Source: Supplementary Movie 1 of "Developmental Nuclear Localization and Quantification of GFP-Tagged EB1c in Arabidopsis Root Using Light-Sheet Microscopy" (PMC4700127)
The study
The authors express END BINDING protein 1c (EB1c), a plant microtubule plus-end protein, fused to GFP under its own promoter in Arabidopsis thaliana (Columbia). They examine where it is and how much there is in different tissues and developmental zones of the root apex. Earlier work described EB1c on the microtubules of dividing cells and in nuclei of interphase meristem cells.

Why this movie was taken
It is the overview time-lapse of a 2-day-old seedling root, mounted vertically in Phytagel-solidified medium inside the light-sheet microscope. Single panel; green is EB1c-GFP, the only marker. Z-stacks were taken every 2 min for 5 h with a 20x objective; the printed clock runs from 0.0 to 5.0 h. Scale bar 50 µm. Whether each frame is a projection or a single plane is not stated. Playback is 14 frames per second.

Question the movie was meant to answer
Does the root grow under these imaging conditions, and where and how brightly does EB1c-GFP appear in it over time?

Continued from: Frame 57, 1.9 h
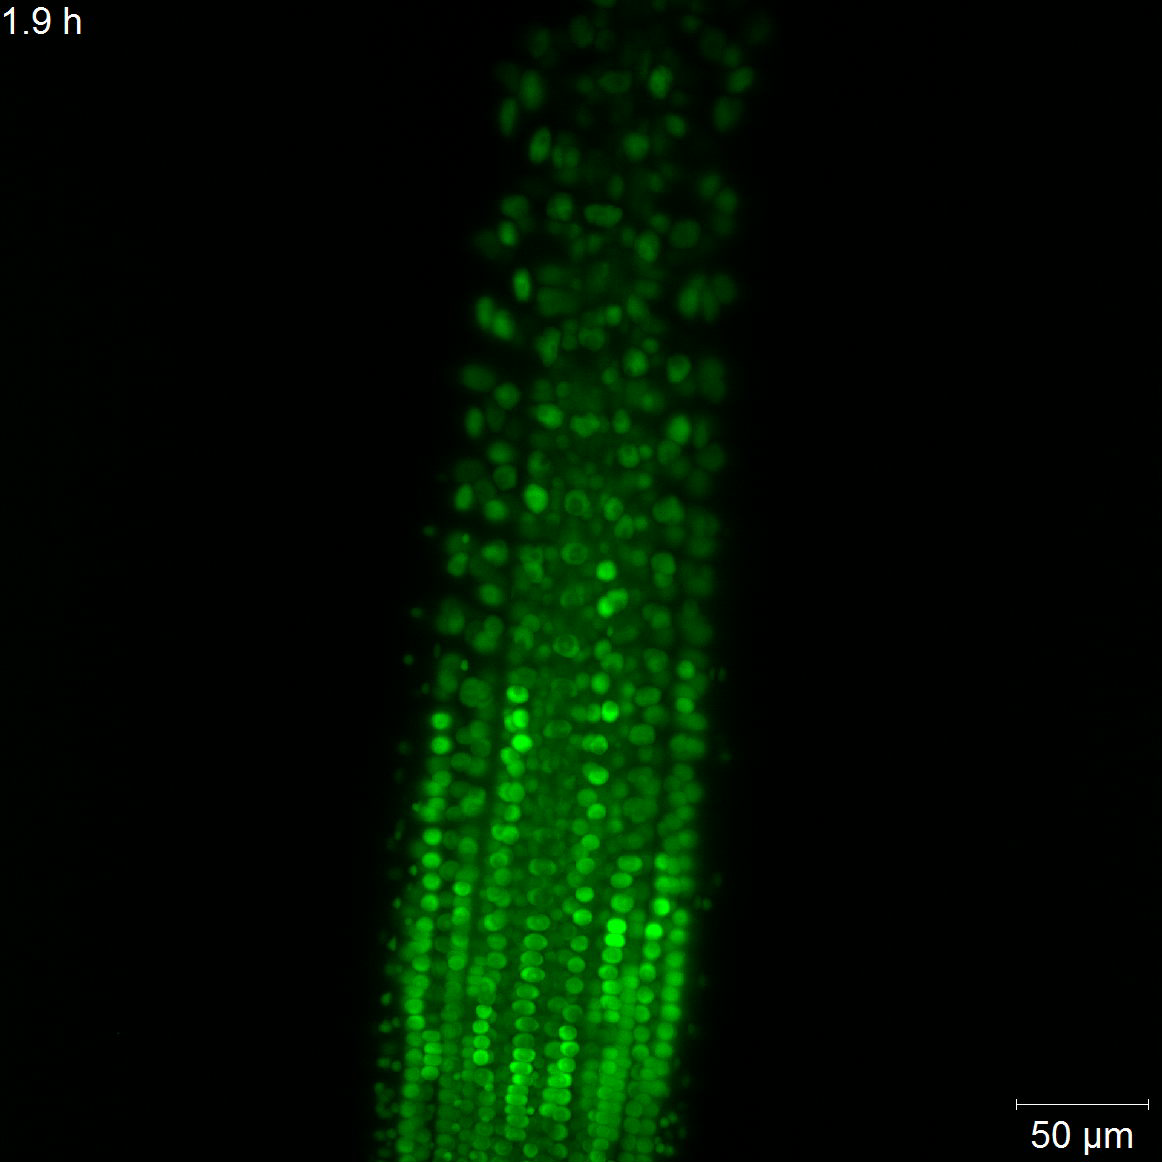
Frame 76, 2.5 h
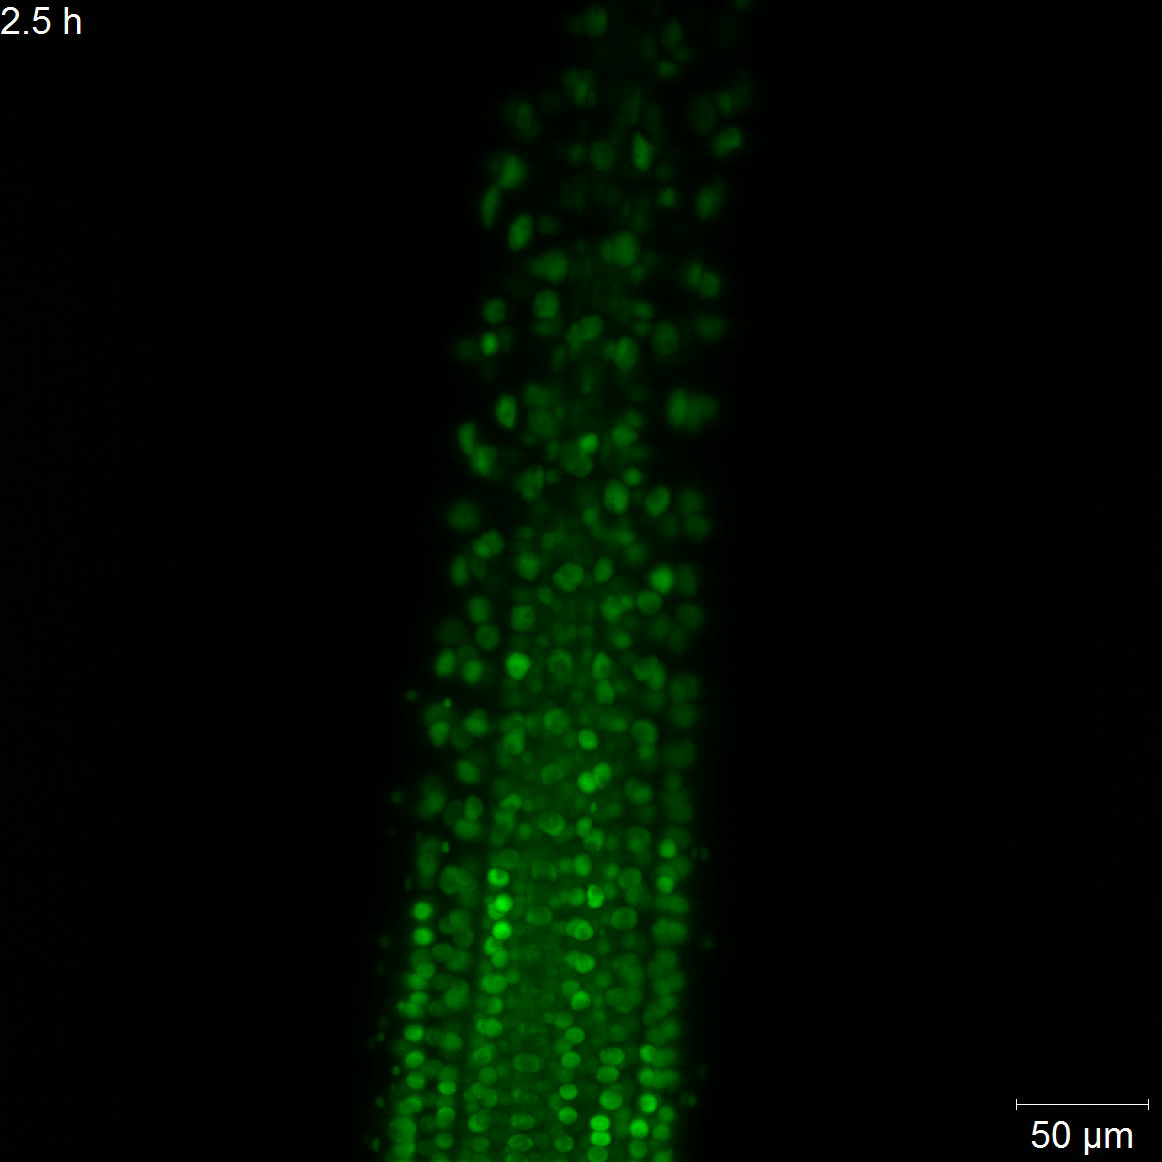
The root is still growing, but now most of its visible advance is made in view, by cells entering rapid elongation. Distal meristem nuclei advance about 74 µm in 38 minutes, near 120 µm/h, while the rearmost trackable nuclei advance only 21–32 µm. Cells between the rear nuclei lengthen by about 20–25%, against roughly 10–15% just proximal to the bright runs and 6% along them. The tracked nuclei fall short of the first 160 µm/h partly because the true tip, and any cells stretching between it and them, are out of view. A modest real slowing probably adds to this.

The rear nuclei stay dim, and some inner ones are narrow along the root axis. Small nuclei over the flanks, probably lateral root cap, reach only to where faster expansion begins and travel with the cells beneath. In other Arabidopsis roots, this layer dies near that boundary (PMC7615778), but no death is seen here.

Tracked nuclei dim by nearly 30% toward the leading edge of the field and about 10% mid-field, but not at the rear, and bright and dim neighbours change alike. Passage into weaker illumination explains this better than uniform bleaching; a gradual developmental loss cannot be excluded.

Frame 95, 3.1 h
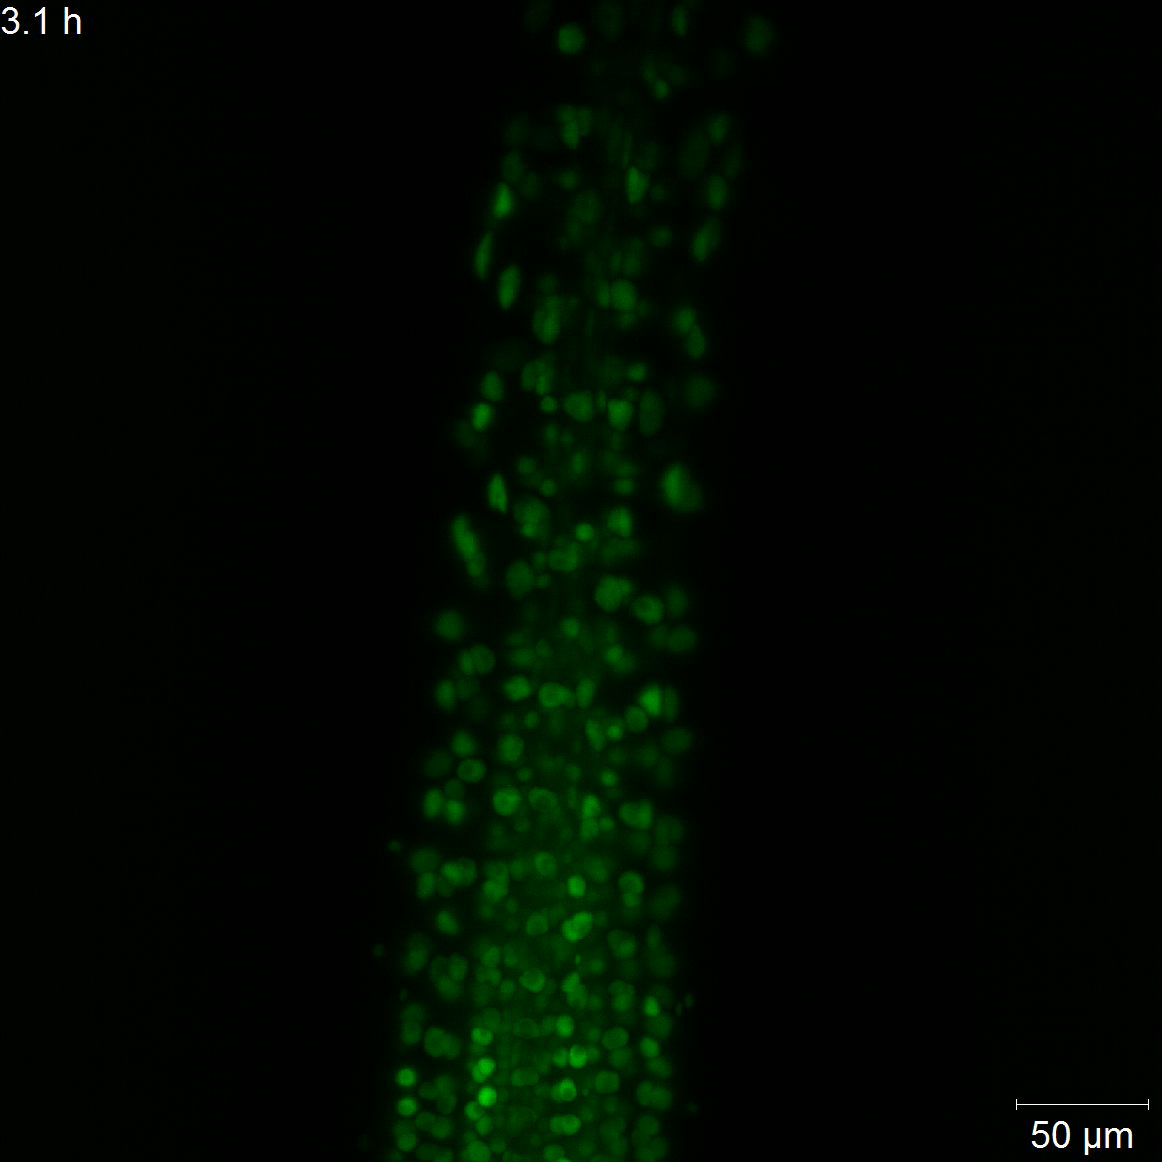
The root is still elongating, and almost all of its visible advance is now made by the cells in view. Bright-run meristem nuclei advance about 61–64 µm in 38 minutes, near 100 µm/h, while the rearmost trackable nuclei move only about 8–12 µm. At least four-fifths of the displacement therefore arises between them, leaving little room for drift. Cells just proximal to the bright runs lengthen by about 9%, and those behind by about 20%. The same bright-run cells travelled faster earlier, but a cell must lose speed as the meristem expanding ahead of it lets it fall behind the tip. Their slowing alone therefore does not show that the root has slowed as much; any true decline is smaller.

Several outer-file nuclei change from round or oval to narrow, spindle-like shapes along the root axis. Their cells are probably elongating around them, with cytoskeletal forces or a growing vacuole flattening each nucleus against the wall. EB1c-GFP stays nuclear through this reshaping, so entering elongation does not visibly release it. Nuclei nearing the leading edge of the field dim by about 20% while rear ones hardly change, again favouring uneven illumination over uniform bleaching.

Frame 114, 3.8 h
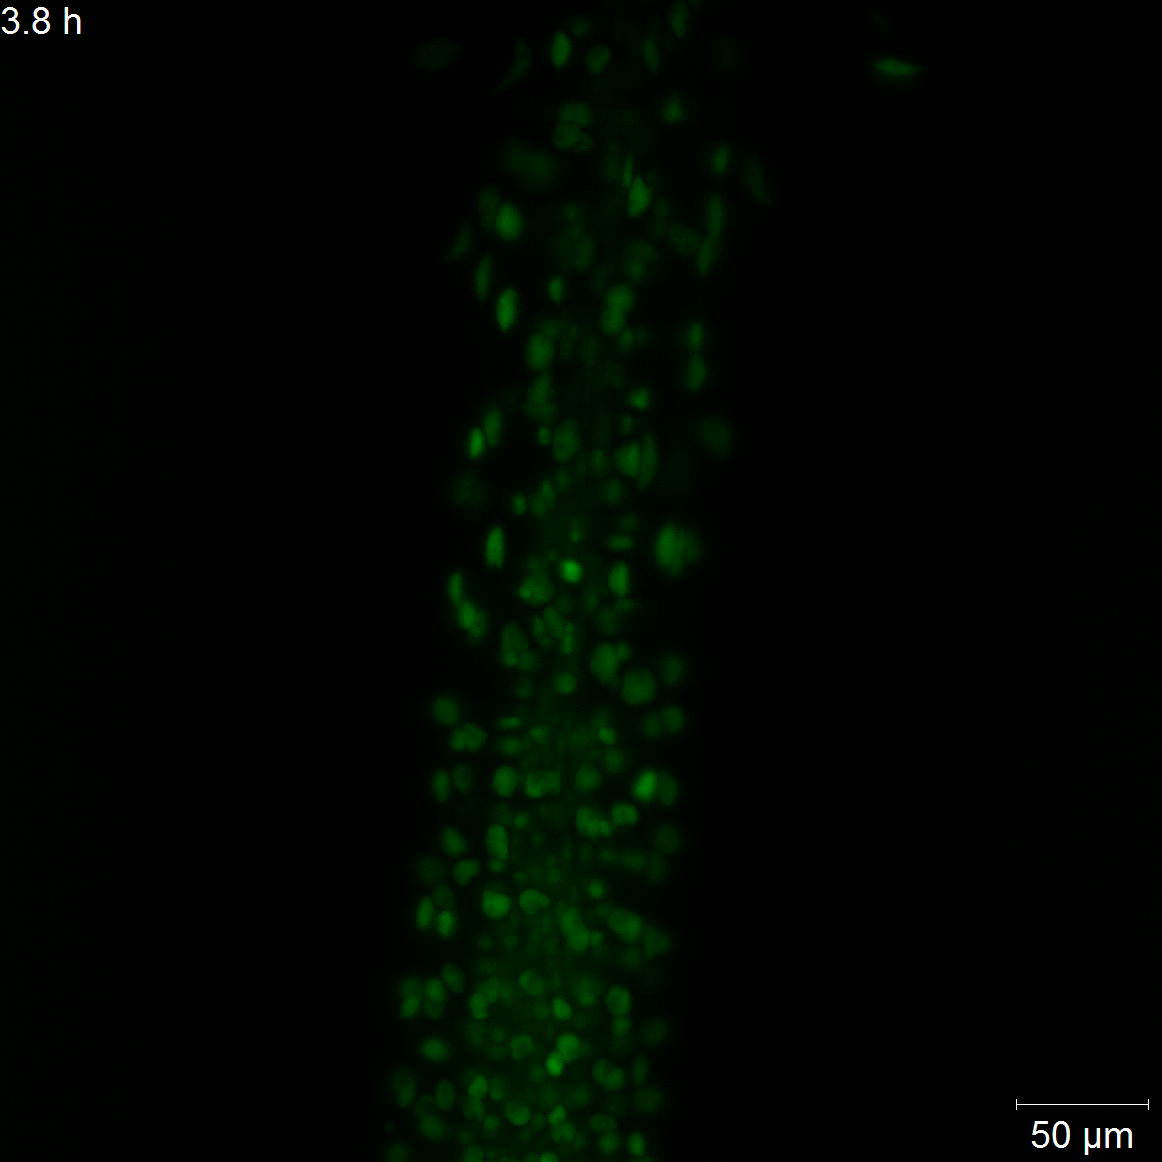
The root is probably beginning to form hairs where its cells have nearly stopped lengthening. At the flank of the most mature tissue in view, one EB1c-GFP-positive nucleus moves about 50 µm outward, nearly perpendicular to the root, and stretches along its path. Its mean speed, about 1.3 µm/min, matches published Arabidopsis hair growth, which averages about 1.3 µm/min (PMC3792037). In such hairs, actin-dependent movement carries the nucleus in and keeps it behind the growing tip (PMC13596882). The hair itself is unlabelled, so a detached cell cannot be excluded, but directed movement makes that less likely. A fainter, transversely stretched nucleus now lies on the opposite flank.

Nearby root nuclei advance only about 4–6 µm in 38 minutes, against 46–50 µm for the most distal ones still trackable, so nearly all the visible advance arises between them. Lengthening is roughly 15–20% over much of this stretch. The bright runs have left view, so tip speed can no longer be measured. EB1c-GFP remains nuclear even in the probable hair cell, well beyond the meristem.

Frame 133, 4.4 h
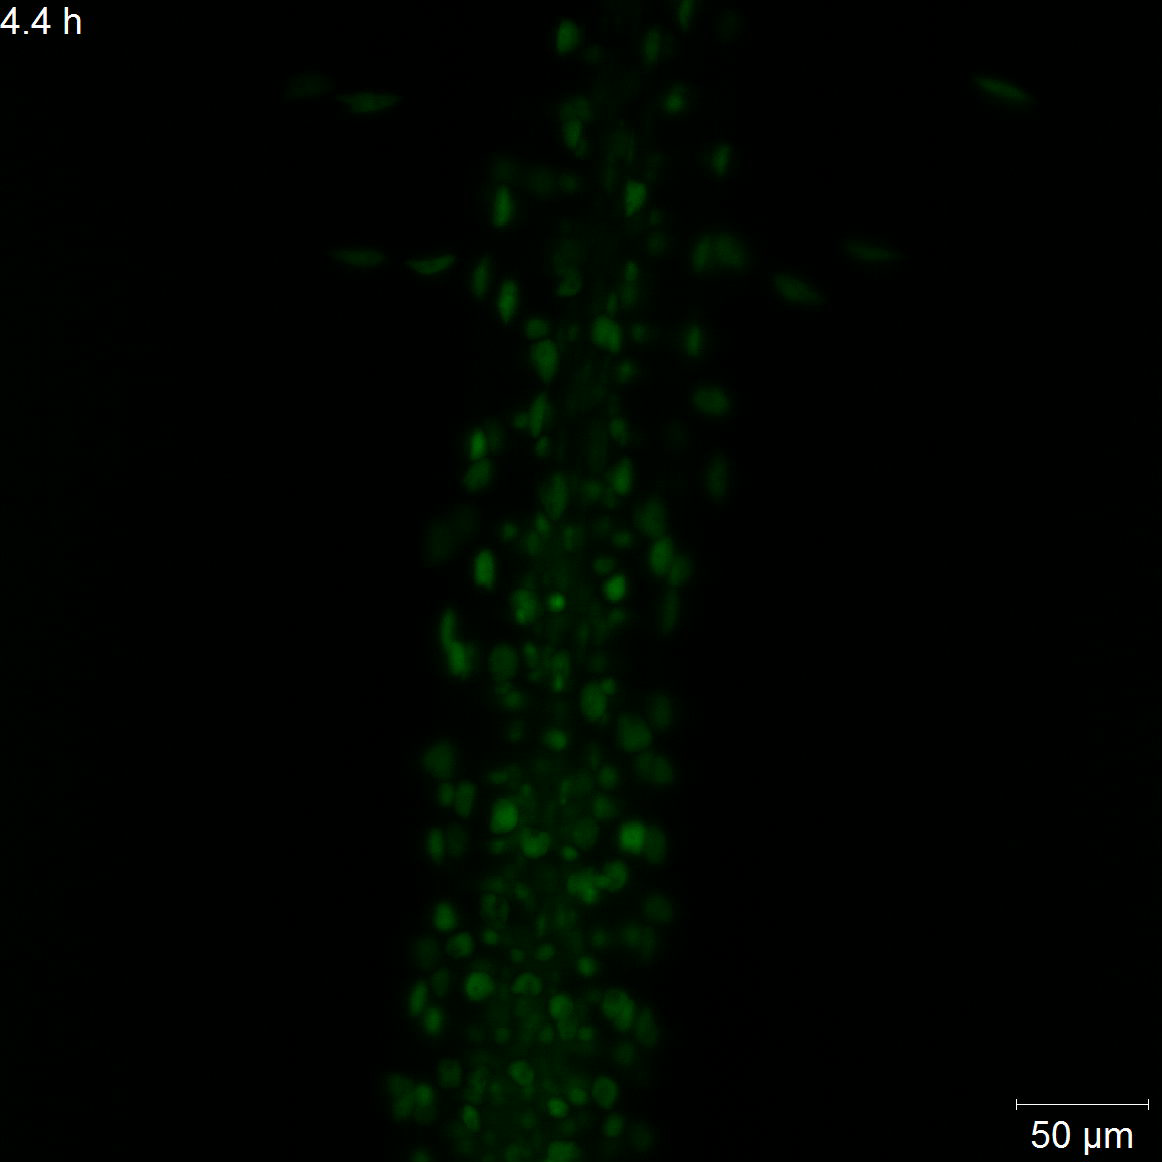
Root hairs are now almost certainly growing from both flanks. At least six spindle-shaped, EB1c-GFP-positive nuclei lie outside the root, each stretched along its path. Those farthest out travelled about 40–60 µm in 38 minutes (1.1–1.6 µm/min), too directed and too numerous for the detached-cell alternative kept open earlier. The hairs themselves remain unlabelled. Each nucleus also moves slightly toward the root tip, as expected if it crosses its epidermal cell to the hair site near the tipward end, known from other Arabidopsis work.

A second rank appears later and about 60 µm nearer the tip, so hair formation spreads tipward as cells mature. It stays behind elongation: root nuclei beside both ranks barely advance, and measurable movement begins only some 60–80 µm farther tipward. Beyond that point cells lengthen by about 15–20%, and the most distal trackable nuclei advance around 37–42 µm. Hair nuclei keep EB1c-GFP, with no visible release into the cytoplasm.

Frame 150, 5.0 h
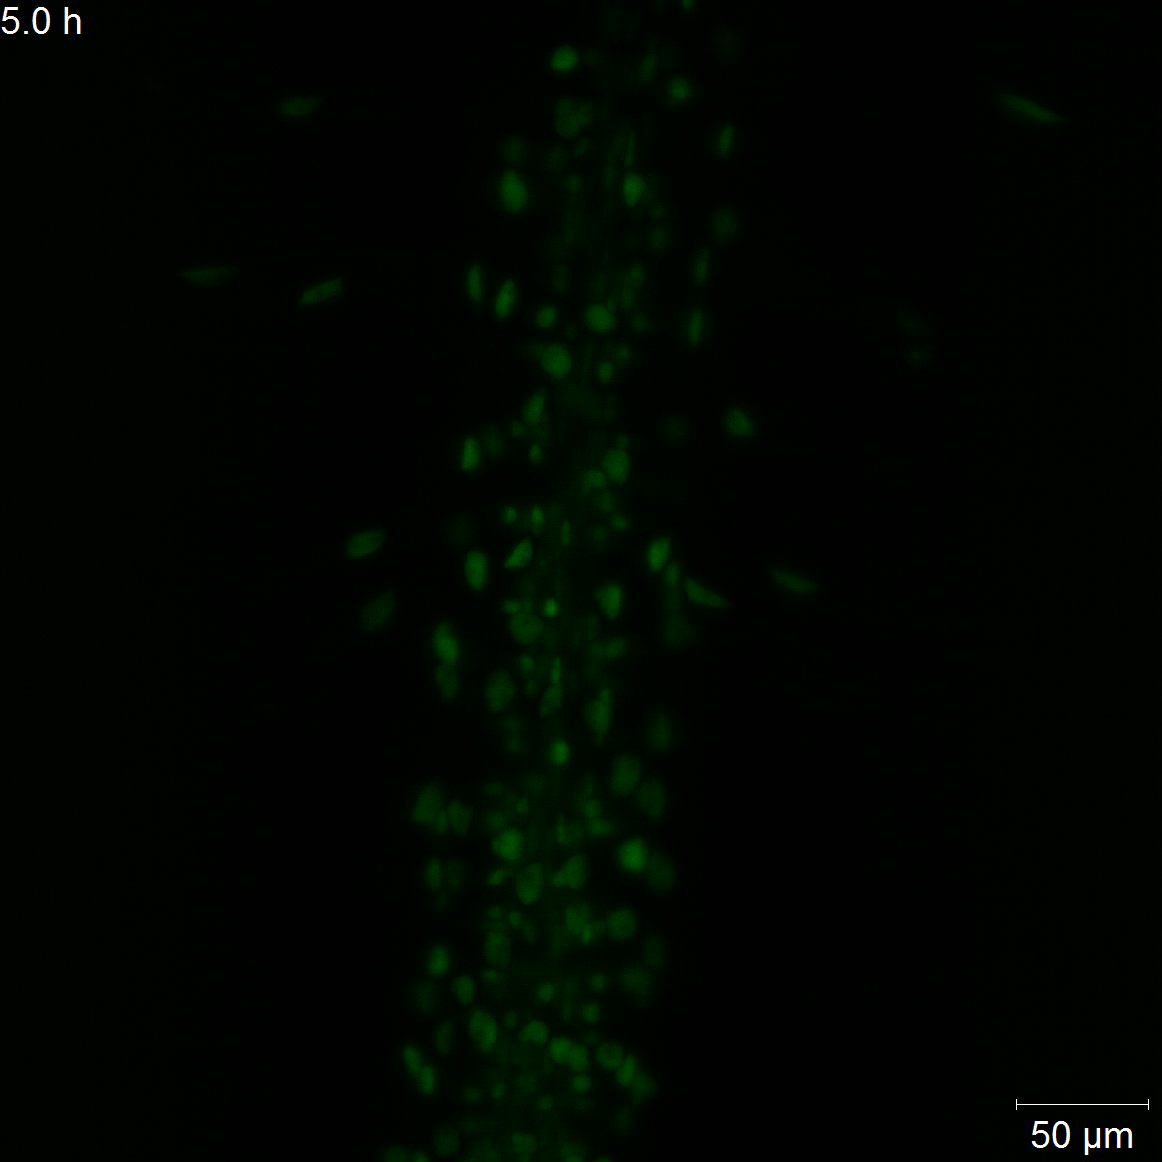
Hair formation has spread another 100–120 µm toward the root tip, following the zone where cells stop lengthening. A third group of EB1c-GFP-positive nuclei now leaves both flanks, and on one flank a further nucleus bulges out between this group and the second. One third-group nucleus slides about 20 µm tipward along its epidermal cell, then turns outward at roughly 1.6 µm/min. Neighbouring root nuclei move only 2–4 µm, so this is transport within the cell. In other Arabidopsis trichoblasts, actin drives the same downward-then-lateral route to the hair site (PMC13596882).

Second-rank nuclei on one side travel 42–57 µm in about 35 minutes. The first-rank nucleus opposite gains only about 11–15 µm, so it has slowed, or its hair bends out of focus. Several second-rank nuclei on its flank fade abruptly at the end, likelier through leaving focus than losing EB1c.

The most distal trackable cells advance only 18–24 µm, because less elongating tissue remains in view; cells there still lengthen by about 9–15%. EB1c-GFP remains nuclear in both elongating and hair cells.

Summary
The Arabidopsis root grows by dividing cells in its meristem and stretching them farther back, which pushes the tip forward. From 0.0 to 0.9 h, meristem and cap advanced at about 160, then 145 µm/h with little stretching in view. As the tip grew out of the field, expanding cells entered. By 1.9 h, the rearmost lengthened about 20% per half hour, and by 3.1 h at least four-fifths of the visible advance arose within view.

EB1c-GFP sat in nuclei except during division. One meristem nucleus emptied within two minutes at 0.6 h; a phragmoplast-like line crossed the cell about 22–26 minutes later, and two sister nuclei refilled beside it about an hour after the loss. Other nuclei emptied or reappeared as pairs, so the meristem was dividing. Nuclei behind it were larger, dimmer and more widely spaced, and several outer-file nuclei narrowed along the root axis from about 1.9 h. From 3.8 h, where lengthening had nearly stopped, nuclei moved outward at about 1.1–1.6 µm/min, almost certainly inside unlabelled root hairs. By 5.0 h, hair formation had reached cells nearer the tip.

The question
Growth is answered clearly. The tip leaves the field by 0.9 h, the same bright nuclei travel about 260 µm between 0.0 and 1.9 h, cells divide, and hairs emerge by 5.0 h. The unequal movement of nuclei rules out drift as the main cause. The directly measured tip slows by about 10% in the first hour. Later falls in nuclear speed exaggerate any slowing, because tracked cells drop behind the tip.

Location is answered at tissue scale: EB1c-GFP is nuclear from meristem to hair cells, and faint spindle- and phragmoplast-like signals appear in dividing cells. Brightness is answered partly. At one level of the field, peak signal more than halves over the first 1.4 h as proximal cells replace meristem, while nuclei tracked across mid-field mostly hold within about 10% per interval, so the gradient is not just bleaching. Individual nuclei dim mainly toward the leading edge of the field, probably from uneven illumination.

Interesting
1. Bright blocks of meristem nuclei keep sharp borders that travel with the same cells for about two hours. Sister nuclei can refill together to above their neighbours' brightness, and three neighbours in one file entered division within about 14 minutes. Blocks may therefore be related cells at a similar time since division, though I am only moderately sure. Three-dimensional lineage tracking with a constitutive nuclear marker would test this.

2. Nuclei keep EB1c-GFP after division stops, even while stretched in hairs. This could be a lasting nuclear role or leftover protein; I am confident of the retention, not of a function. Photoconvertible EB1c would separate old from new protein, and *eb1c* mutants with a histone marker would test effects on nuclear shape and movement.

3. Outgoing nuclei form three loose ranks at similar levels on both flanks (5.0 h), though one nucleus leaves between two ranks. Cell age may coordinate hair initiation around the root, or each rank may simply be the next cell in its file. Imaging all epidermal files with membrane and hair-site markers would show whether the timing exceeds chance.

